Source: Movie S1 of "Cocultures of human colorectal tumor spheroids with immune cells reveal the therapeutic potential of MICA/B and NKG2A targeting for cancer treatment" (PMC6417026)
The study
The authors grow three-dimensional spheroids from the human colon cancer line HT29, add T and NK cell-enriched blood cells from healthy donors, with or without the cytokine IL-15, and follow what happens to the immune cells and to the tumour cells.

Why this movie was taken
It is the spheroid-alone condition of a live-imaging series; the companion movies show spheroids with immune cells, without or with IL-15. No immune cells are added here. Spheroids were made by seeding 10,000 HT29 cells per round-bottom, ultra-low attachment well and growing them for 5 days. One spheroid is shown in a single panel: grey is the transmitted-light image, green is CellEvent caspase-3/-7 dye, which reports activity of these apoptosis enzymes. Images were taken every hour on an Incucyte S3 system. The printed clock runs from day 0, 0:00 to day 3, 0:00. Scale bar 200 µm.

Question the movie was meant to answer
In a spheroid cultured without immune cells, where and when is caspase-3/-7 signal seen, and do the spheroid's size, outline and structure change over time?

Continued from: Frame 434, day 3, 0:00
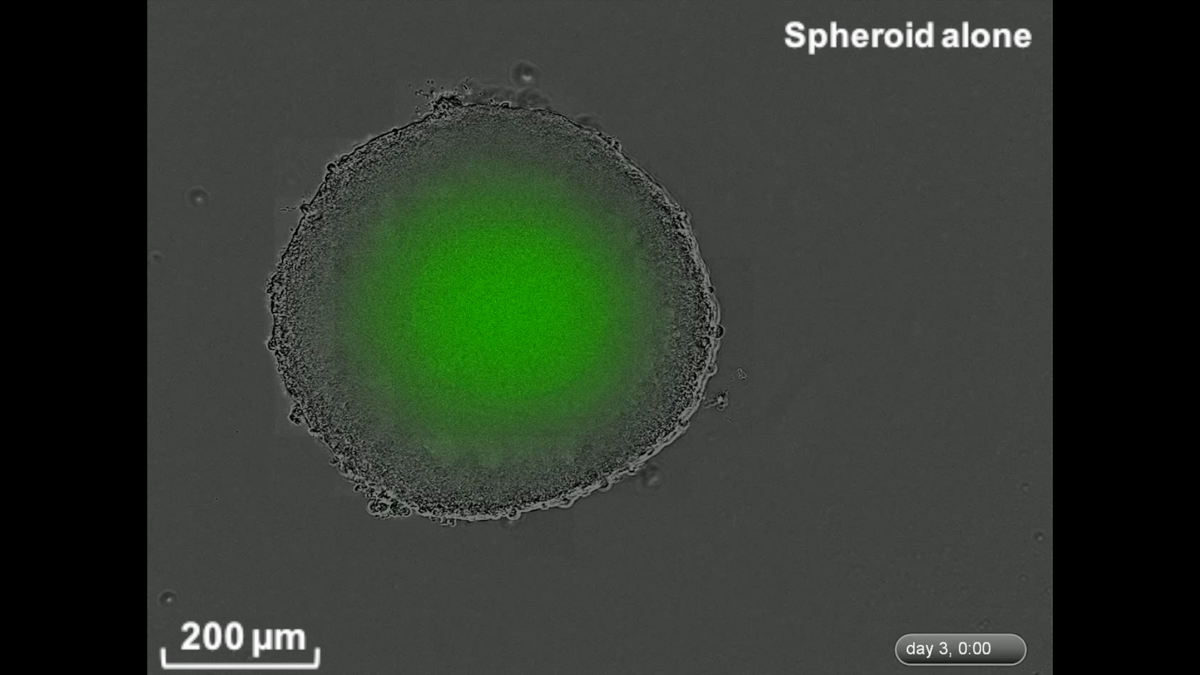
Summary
HT29 cells form a cohesive spheroid that nothing anchors to the well. Oxygen and nutrients enter from outside, so the deepest cells are probably starved and die while outer cells survive; sections of other HT29 spheroids over 500 µm likewise show cleaved caspase-3 in the core and dividing cells in the outer layers (PMC5352092). Caspase signal was central and patchy at day 0, 0:00, rose steeply and nearly levelled off by 7:00, probably largely through CellEvent loading into a core already containing active caspase. During day 1 its outer part dimmed as the spheroid tilted and the focus changed. Between 19:00 and 20:00 on day 1 it lost a further tenth at all depths at once, probably an optical change. It then rose by a little over 1% an hour until the end, suggesting continuing apoptosis in the core. The rim stayed largely caspase-dark.

The spheroid grew from about 490 by 460 to 575 by 535 µm, roughly a sixth per axis. Division in the outer layer is the likely cause, although none was resolved. The spheroid also slid and tilted, most clearly from day 1, 10:00, covering and uncovering a clump of loose cells. Its surface roughened locally, but its margin never broke.

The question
The movie answers this partly. Caspase signal is central throughout: weak at day 0, 0:00, strong by 7:00, and still central at day 3, 0:00. One surface cell was the clear exception: positive from 5:00, brightest at 7:00, and gone with its signal at 14:00. Size increases slowly. The outline stays continuous, becoming rougher and slightly less round. The dark rim keeps a thickness of about 70 µm, because the faint edge of the core moves outward about as far as the margin; the core signal itself becomes smoother.

The timing of death is unclear, because retained dye records past as well as current caspase activity, and loading, focus and display saturation affect brightness. In both companion movies the core is already bright at 0:00, so the steep early rise here is no sign that death began then. Flat images cannot give volume or the core's depth, and this is one spheroid.

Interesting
1. Core signal rose in two phases, early and again from day 1, 20:00, steadily to the end. The second could be renewed or continuing apoptosis; I am moderately unsure, since a slow change in focus or thickness could contribute. The abrupt dimming just before it has no counterpart at that hour in the companion movies, so it belongs to this well and says little about cells. Adding dye a day beforehand, with and without a pan-caspase inhibitor, and imaging optical sections would test the second rise.

2. From 7:00 to the end, the faint limit of the caspase zone widened from about 375 to 430 µm while the spheroid widened by a similar amount. A nearly constant dark rim is what survival limited by supply from the medium would give; one oxygen model predicts that the viable rim thins only gradually toward a limit as spheroids grow (PMC3899881). Confidence is low to moderate, because the core's edge blurred, its brighter part expanded little overall, and flattening is possible. Sections stained for EdU, pimonidazole and cleaved caspase-3, plus altered oxygen, would test this.

3. A caspase-negative granular cluster erupted on the margin within an hour, by day 2, 15:00, where the surface had been nearly smooth, and then travelled with it, alongside rounded surface cells. This could be loosening, caspase-independent death or extruded dead material. I am confident of attachment, but not of cause. A membrane-impermeant death dye, E-cadherin staining and regrowth of collected cells would distinguish these.

